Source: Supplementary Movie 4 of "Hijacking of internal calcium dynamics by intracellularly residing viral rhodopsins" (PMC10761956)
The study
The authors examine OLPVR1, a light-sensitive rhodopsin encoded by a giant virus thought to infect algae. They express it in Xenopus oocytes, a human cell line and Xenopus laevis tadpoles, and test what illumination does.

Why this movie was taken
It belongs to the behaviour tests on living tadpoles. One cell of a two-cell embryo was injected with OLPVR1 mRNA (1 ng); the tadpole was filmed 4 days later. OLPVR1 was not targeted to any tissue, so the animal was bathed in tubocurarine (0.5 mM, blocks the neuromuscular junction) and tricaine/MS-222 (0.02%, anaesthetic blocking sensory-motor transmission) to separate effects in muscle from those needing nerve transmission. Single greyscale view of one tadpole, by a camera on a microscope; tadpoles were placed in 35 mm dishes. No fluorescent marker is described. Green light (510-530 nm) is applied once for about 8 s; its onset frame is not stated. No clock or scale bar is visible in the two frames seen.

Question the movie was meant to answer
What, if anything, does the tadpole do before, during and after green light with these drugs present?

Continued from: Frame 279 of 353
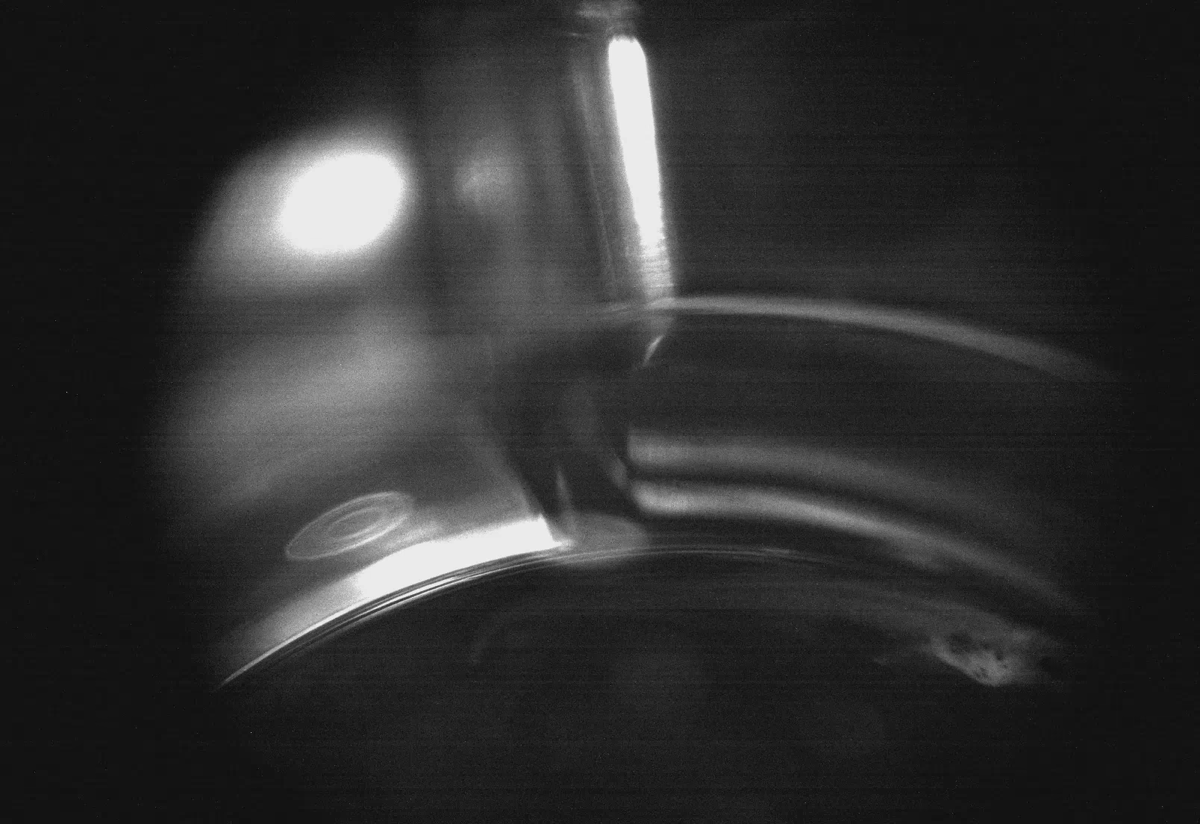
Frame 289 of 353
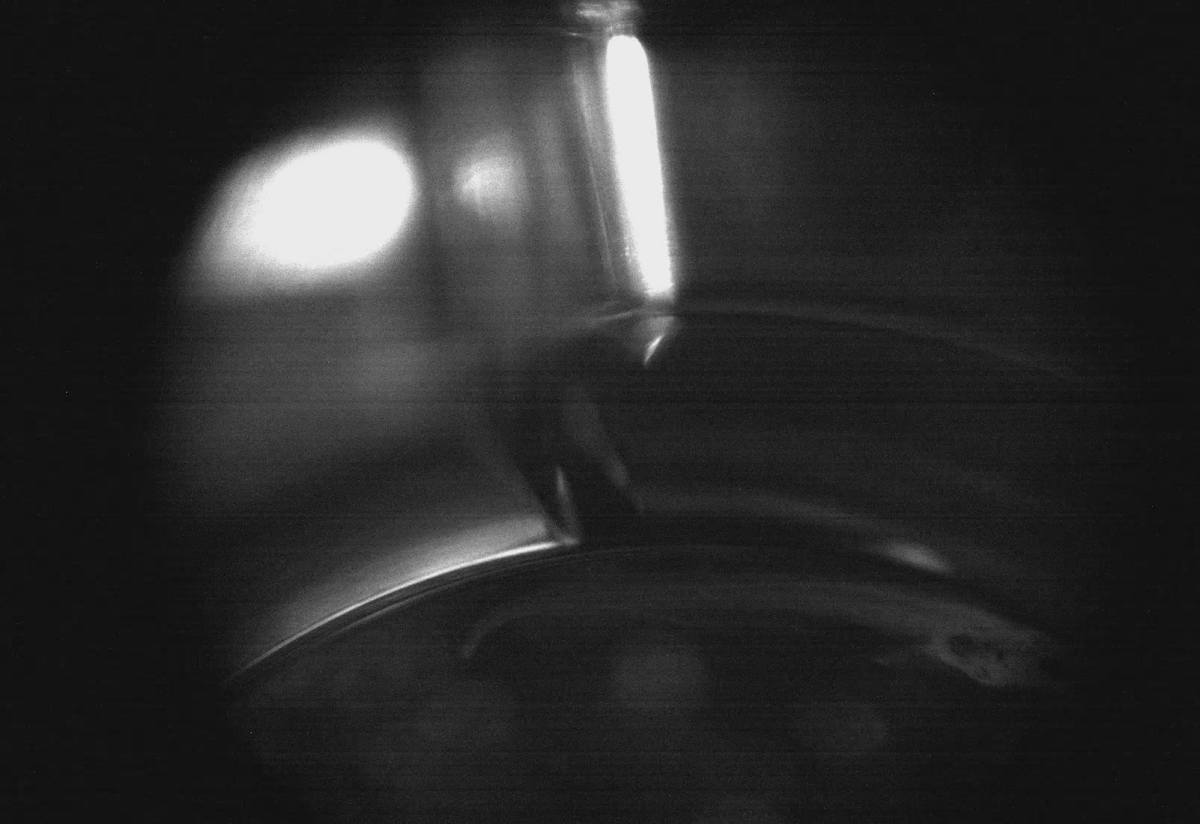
The tail muscle begins to let go as the probable green stimulus leaves the animal. The hook toward the hindgut side is still present, but by frame 289 its tip has moved back toward the wall by about 0.4 of an eye's length. Much of that comes in the last one or two frames. Because the body creeps the other way, this is loss of force in the tail and not drift, and no swimming stroke follows.

The light did not simply end near frame 279: it moved past the tail tip, brightened the wall beyond it from frame 282 to 287, then dropped sharply at frames 288 and 289. By now head, trunk and tail are little brighter, relative to the background, than before the stimulus.

The bend has therefore persisted through most of the light loss over the tail, and its opening gathers pace as the last of the light goes. That fits calcium around the myofibrils falling once OLPVR1 activation ends, with SERCA clearance and cross-bridge detachment lagging behind it. Only a couple of frames follow the sharpest drop, so how fast the force disappears is still open.

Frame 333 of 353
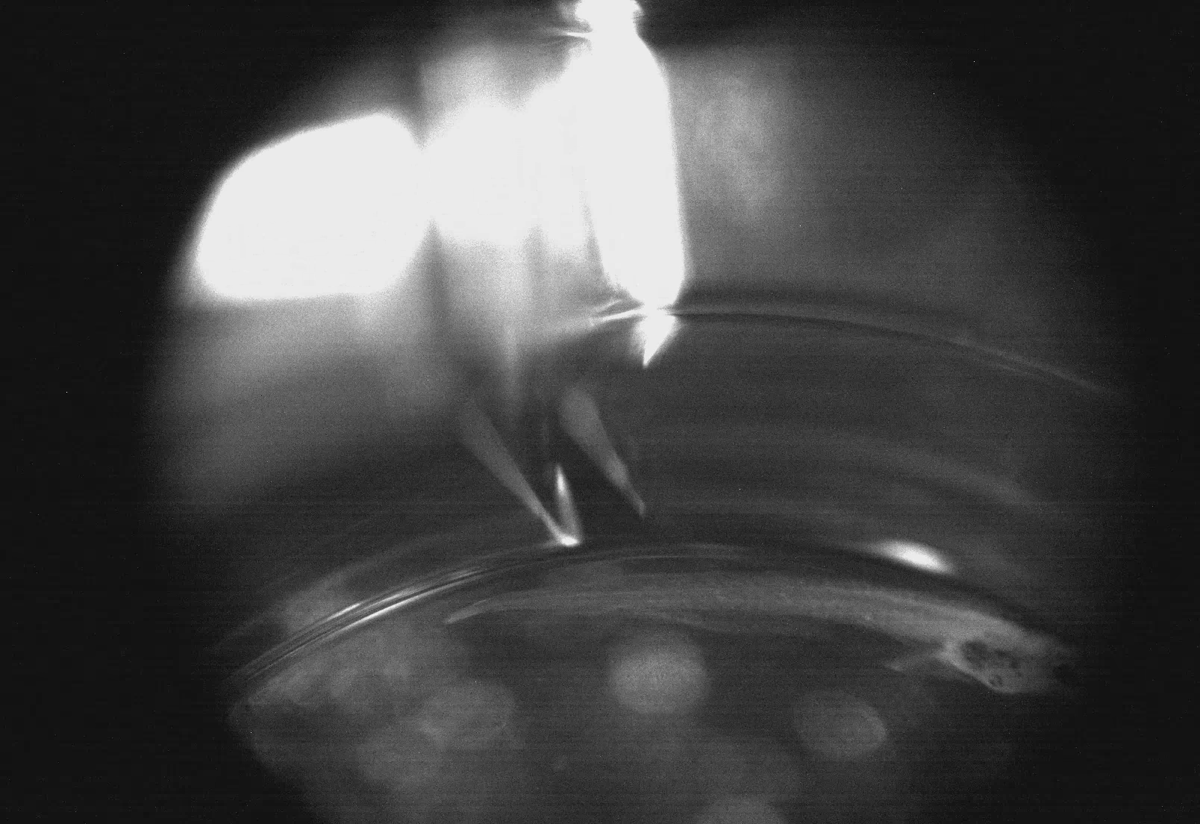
The tail muscle relaxes as the stimulus ends. The last glow along the wall beside the tail is gone by about frame 292, while the tip is still hooked but already opening. By frame 304 the hook has largely opened: the tip swings about one eye's length away from the head and back toward the wall, opposite to the animal's glide. It straightens a little more until about frame 320 and stays so to frame 333, with no rebound bend or swimming stroke.

At an estimated 20 to 25 frames per second, the main release took under a second, so the prolonged after-contraction I considered is not seen. Probably OLPVR1 drive ceases, SERCA returns calcium to the sarcoplasmic reticulum, cross-bridges detach and the elastic notochord straightens the tail. The tail also relaxed once during illumination, so this timing supports light dependence without proving it. The whole field brightens evenly, to its level before the stimulus, between about frames 292 and 308, so this is camera exposure recovering, and no contraction accompanies it.

The slow headfirst glide, which had dropped to about a third of its earlier pace in the light, returns to that pace after about frame 300. The push behind it, probably ciliary, therefore seems to recover together with the dark.

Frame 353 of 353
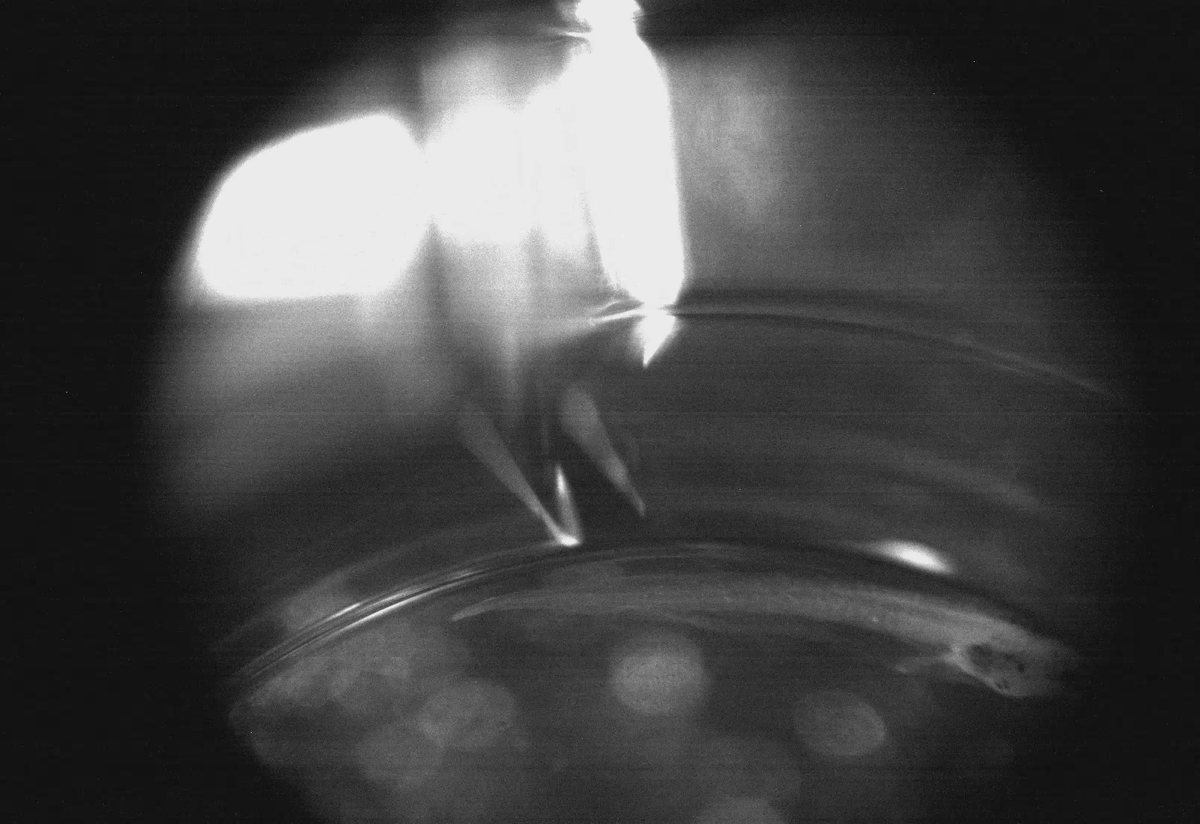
The tadpole ends the movie with its tail muscle relaxed and the slow headfirst glide continuing. Eye, belly, hindgut outlet and tail tip all advance a little in the same direction, roughly a quarter of an eye's width at the head and close to the pace before light. The tail stays nearly straight, with no renewed hook, rebound or swimming stroke. A push that carries on while the muscle is silent fits beating epidermal cilia, though a bath current is still possible.

Calcium around the myofibrils has therefore probably settled back to rest, with SERCA keeping it there and no OLPVR1 drive left. Across the movie, tail bending appeared only around the period of strong added light, twice and toward the same side, despite drugs that should block nerve transmission. That favours a light-triggered signal within muscle. It remains one animal and one pulse: calcium was not measured, and heating or incomplete block cannot be excluded without an uninjected control.

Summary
Axial muscle shortens when calcium rises around its myofibrils and relaxes as SERCA pumps return that calcium to the stores. Nerve input to this muscle should be blocked here, so OLPVR1, known from other work as a light-gated cation channel (PMC7659345), probably supplied the trigger within the fibres. Before added light (frames 1 to about 94), the tadpole glided slowly headfirst with silent muscle, probably driven by skin cilia. Light rose from about frame 95 and was strong by 108. The rear tail began to bend at frame 114, was hooked by about 120 and held until about 153. It relaxed by 174 in continuing light, curled again to the same side from about 200, tightened further between 242 and 255, and held. Light on head and trunk fell mainly between 262 and 270, later on the tail, and was gone by about 290. The hook may have eased slightly from about 269, opened quickly from about 289, was largely open by 304 and nearly straight by 320. If the light lasted the stated 8 s, filming ran at roughly 20 to 25 frames per second and latency was under about a second. No swimming strokes appeared.

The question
This movie answers the question partly. It shows the behaviour clearly: only gliding before the light, one-sided tail bending during it (frames 114 to about 167 and from about 200), and release within about a second of the light's end, followed by quiet gliding to 353. Bending despite tubocurarine and tricaine favours a trigger within muscle, downstream of the synapse; in zebrafish larvae, standard tricaine doses spare directly evoked muscle contraction (PMC4121177). It does not prove that OLPVR1 in muscle is responsible: the movie has one animal, one pulse, no test of drug block and no calcium readout. In the study's separate LacZ movie, a tadpole keeps its tail straight through a longer green exposure, which argues against light or heat alone, though that movie's description mentions no drugs. Light onset and offset are inferred, and camera exposure changes explain much of the dimming between frames 190 and 225. Relaxation from 153 to 174, in light, shows that force does not simply follow illumination.

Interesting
The tail contracted twice in one illumination. Calcium may be released, pumped away and released again, or different fibres may take turns. I am confident of the two bends, but not of the cause; lamp movement could contribute. Calcium imaging under fixed, uniform light, with stores depleted or external calcium removed, would test this.

Both bends went to the belly side of an animal seen nearly in profile and stayed near the rear of the tail. Half-embryo mRNA inheritance should favour left or right, which would bend an untwisted tail toward or away from the viewer, so it does not explain this side simply. The tail may be twisted, the wall could restrict movement, and thin tail tissue bends easily. Confidence is moderate. Co-injecting a lineage tracer and filming from above, away from the wall, should show whether bending follows the injected side.

Headward gliding slowed to about a third of its pace during illumination and returned fully afterward. It stayed slow from about 174 to 196, when the tail was nearly straight, so drag from the hook is not the whole explanation. Cilia-driven flow over Xenopus skin peaks around four days (PMC10482390), and OLPVR1 in skin could alter ciliary beating; water currents or contact with the wall could also matter. Confidence in the slowing is good, in its cause low. Bead-flow and ciliary beat measurements in injected and uninjected animals, with contraction blocked, would separate these.

